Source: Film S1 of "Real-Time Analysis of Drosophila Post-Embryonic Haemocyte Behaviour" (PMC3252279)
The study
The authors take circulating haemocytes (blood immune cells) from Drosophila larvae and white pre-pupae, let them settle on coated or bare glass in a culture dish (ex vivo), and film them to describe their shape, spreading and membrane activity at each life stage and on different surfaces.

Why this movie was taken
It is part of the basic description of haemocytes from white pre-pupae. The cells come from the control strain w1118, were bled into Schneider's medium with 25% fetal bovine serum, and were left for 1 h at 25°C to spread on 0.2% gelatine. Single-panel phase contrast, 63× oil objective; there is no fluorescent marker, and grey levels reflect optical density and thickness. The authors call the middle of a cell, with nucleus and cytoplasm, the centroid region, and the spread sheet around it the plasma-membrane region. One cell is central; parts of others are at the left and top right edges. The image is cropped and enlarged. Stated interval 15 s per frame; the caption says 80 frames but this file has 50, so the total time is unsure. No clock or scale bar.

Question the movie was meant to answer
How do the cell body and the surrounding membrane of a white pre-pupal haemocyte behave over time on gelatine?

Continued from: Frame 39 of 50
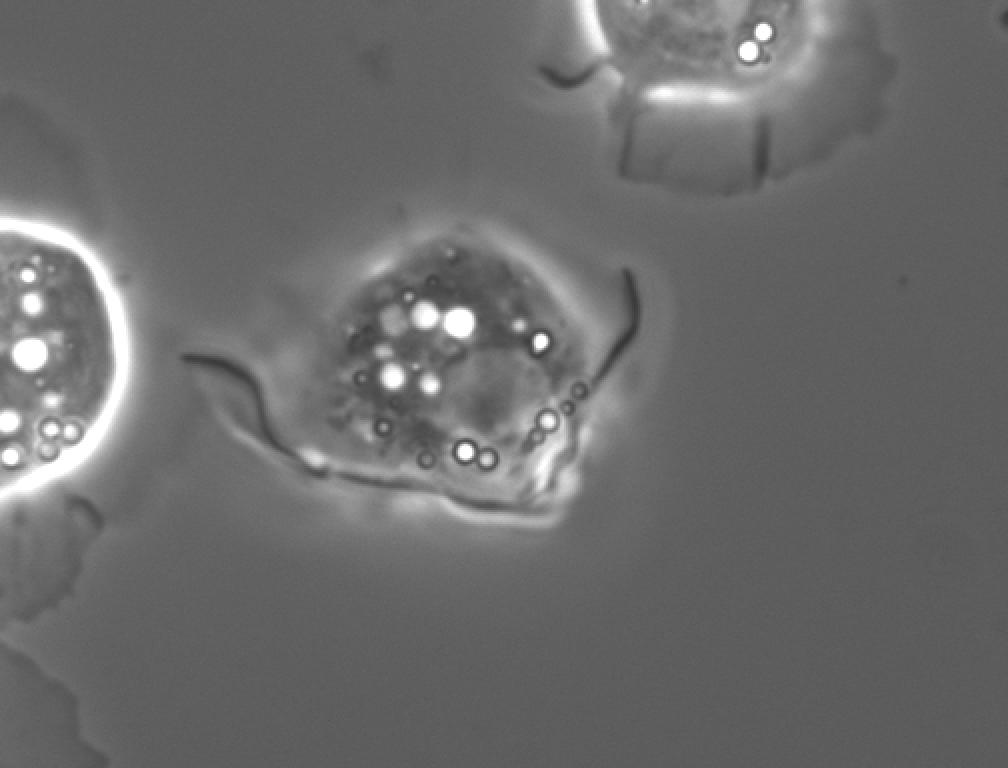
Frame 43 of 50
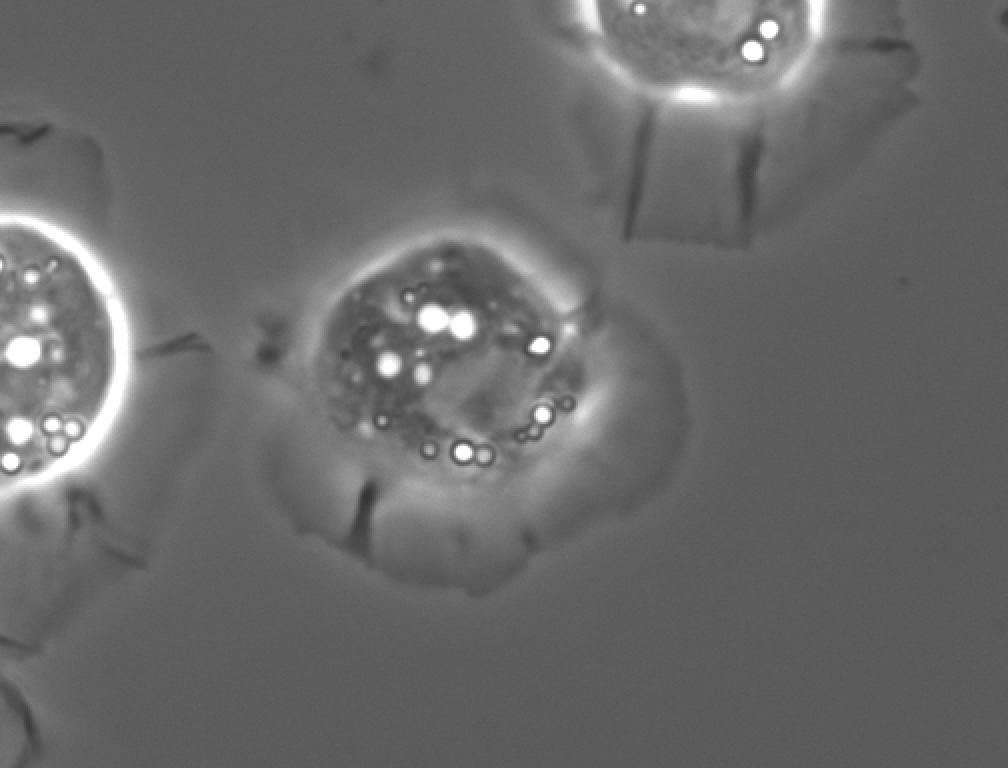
The haemocyte rebuilds its lamella for a third time, again starting behind the collapse. Within about 30 s at the stated interval, separate thin lobes emerge from the underside and right flank. By the next frame they form a nearly continuous skirt from the upper right to the lower left, which then widens, consistent with renewed branched-actin assembly and re-adhesion. The heaped membrane at the lower right flattens away as the sheet grows, so withdrawn material may be reused, though the movie cannot trace it.

A curled edge between two new lobes straightens into a dense radial ridge within about 30 s. This ridge therefore probably arises where independently advancing lobes meet and buckle, a seam by origin even if earlier ones proved temporary.

The right spike shrinks to a tuft and the old left fold to an isolated-looking remnant, so both fronts are running out. The left neighbour's growing sheet comes up to the tip of that left fold and may touch it before the tip is drawn back. Touch could hasten that last withdrawal, but the front was already moving that way. The upper neighbour extends its facing sheet between two lengthening ridges and stays clear. The centroid becomes rounder but stays put.

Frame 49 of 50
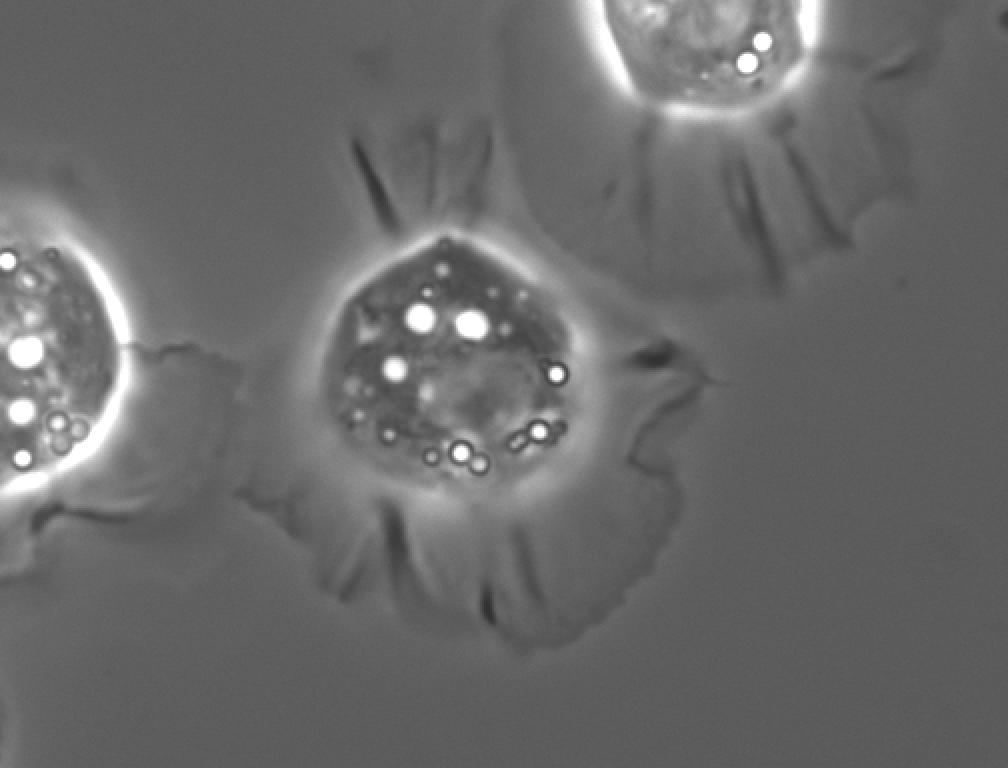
The haemocyte completes its third recovery and is probably entering a fourth collapse while both neighbours close in. Within about 45 s at the stated interval, the old left remnant is drawn in and a new top lobe joins the skirt, consistent with branched-actin protrusion. New ridges thicken on the underside and right flank, some within sheet that already looked continuous, so compression by actin flow could buckle the sheet as well as meeting lobes.

The right margin then turns jagged and caves in below the right-hand ridge, some 15 frames after the third collapse began. The lower-right sheet below it is still advancing, so this onset sits higher on the flank than before.

The upper neighbour spreads its facing sheet until it lies against the central cell's upper-right rim, probably touching it, just above the failing margin. On the other flank the left neighbour's sheet meets the central cell's; within about 30 s the lower-left edge roughens and pulls back, and the neighbour's lower sheet folds. Contact may therefore contribute on both sides, as in embryonic haemocytes, where coupled lamellae build tension before they recoil [PMC4398973]; a recurring local cycle would also fit. The nucleus and droplets barely shift between frames.

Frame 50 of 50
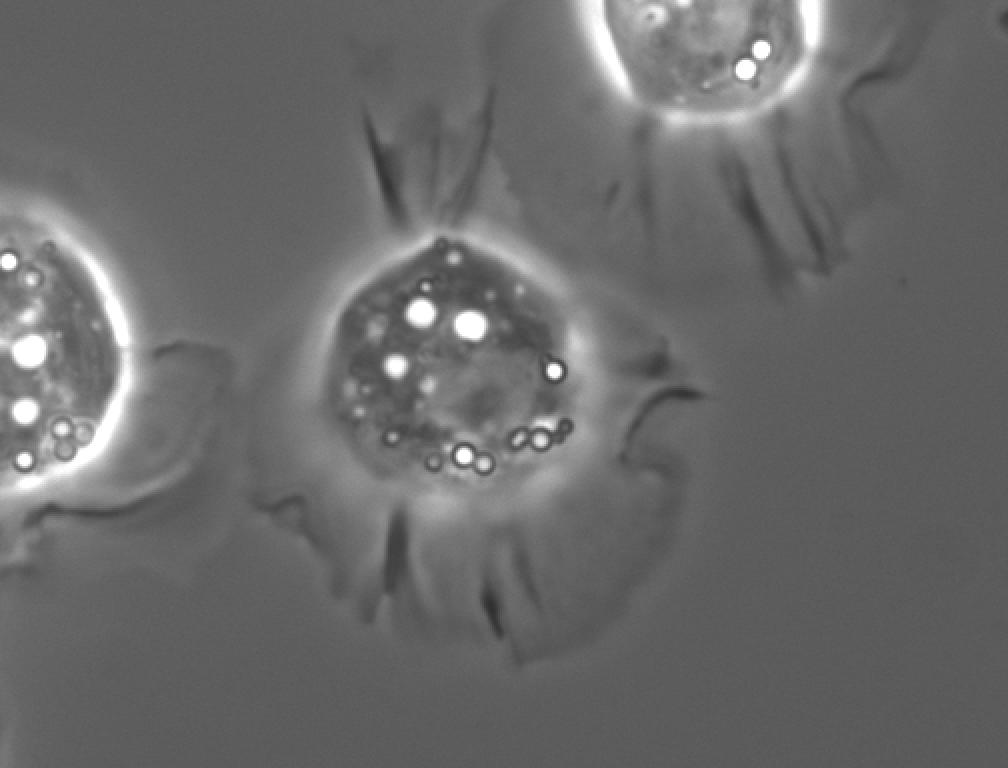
The haemocyte takes its fourth collapse one step further: the caved-in right margin has thickened and curled into a dense, curved fold within 15 s at the stated interval, the form the third collapse took just before it stripped the flank. Edge membrane is probably lifting and being drawn in by actomyosin tension. The lower-right sheet beneath is still spread, so full withdrawal remains unseen.

The lower-left edge also curls a little further inward, while the ridges on the top lobe lengthen. The left neighbour gathers its lower sheet into one long fold. The upper neighbour's facing sheet still lies against the central cell's upper-right flank, yet it is its outer sector, facing away, that folds back, so withdrawal there needs no contact with this cell.

Over the movie, the centroid has shifted by only about a tenth of its own width, with local droplet shuffling, while the surrounding membrane repeatedly spread, buckled, collapsed and regrew. Such cycling may probe the surface for adhesion or targets, though that function is a guess.

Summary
The haemocyte, probably a plasmatocyte, keeps a thick, nearly stationary centroid inside a lamella that it repeatedly spreads, folds, withdraws and rebuilds. At the stated 15 s interval, this file spans about 12 min.

The right to lower-right sheet began collapsing at about 0:45, 4:00–4:15 and 8:00, and a fourth collapse started on the right flank at about 11:45 without being seen through. During the first three, the margin roughened or buckled and membrane folded against the cell body, leaving the lower right stripped by about 1:45, 4:45 and 9:15. Fronts then ran both ways round the perimeter, with new lamella following behind. Each recovery took roughly one to two minutes (by about 3:15, 6:15 and 10:30–12:00), whereas a sector often collapsed in 15–30 s. Radial ridges formed, lasted a minute or more and were often swept into the next fold.

In other fly haemocytes, Rac- and Arp2/3-driven branched actin extends the lamella, while retrograde flow and myosin II pull it back. Here, rising tension overcoming adhesion is a likely trigger, but neither was visible. Repeated spreading may sample the surface, which is a guess.

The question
This movie answers the question clearly for this cell and only partly for white pre-pupal haemocytes in general. The centroid stays almost in place: its outline rounds, droplets shuffle locally and it ends about a tenth of its own width from where it began. Even the near-complete stripping of the right flank and underside (frame 39) does not drag it along. The surrounding membrane is highly dynamic and changes sector by sector. Frames 6–10, 18–21 and 36–39 show collapse; 10–14, 21–26 and 39–49 show recovery. Both neighbours also spread and fold their sheets, although they are only partly in view. The behaviour matches the non-polarised active class, about 62% of white pre-pupal haemocytes in a later ex vivo study; the rest were polarised, with a lamellipodium and trailing edge [PMC3863427]. The movie cannot show mechanism, and its total duration is uncertain.

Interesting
1. The right to lower-right lamella starts to collapse every 3–4 min, but the strippings that complete are about 3 and 4.5 min apart and the starting point shifts, so this is no strict clock. It could be an excitable cycle of actin growth, tension and adhesion failure; a model of excitable branched actin does reproduce repeated whole-lamellipodium cycles in epithelial cells [PMC3914813]. Confidence is moderate: four onsets in one cell, the last incomplete. Perimeter kymographs of many cells expressing actin and myosin II reporters, with and without Rho kinase inhibition, would test it.

2. Ridges appear where lobes meet, but also within continuous sheet, and rarely stop collapse fronts. They may be compression folds pinned briefly at their tips, rather than stable actin bundles. Confidence is low to moderate. Interference reflection or TIRF imaging with talin and actin reporters would separate folds, bundles and adhesions.

3. Contact may add to the cycle. The first three collapses began away from any neighbour. The fourth began while the upper neighbour's sheet was closing against the adjoining upper-right rim, and after the left neighbour's sheet met the central cell's (about frame 47) both cells withdrew lower membrane nearby. When the upper neighbour's ridge reached the central margin (frames 29–31), only the neighbour folded back there. In embryonic haemocytes, coupled lamellae build tension and recoil, but not on meeting the lamella of a static cell [PMC4398973], so these near-stationary cells may not respond the same way. Confidence is low. Comparing retraction timing in isolated and colliding cells would test it.

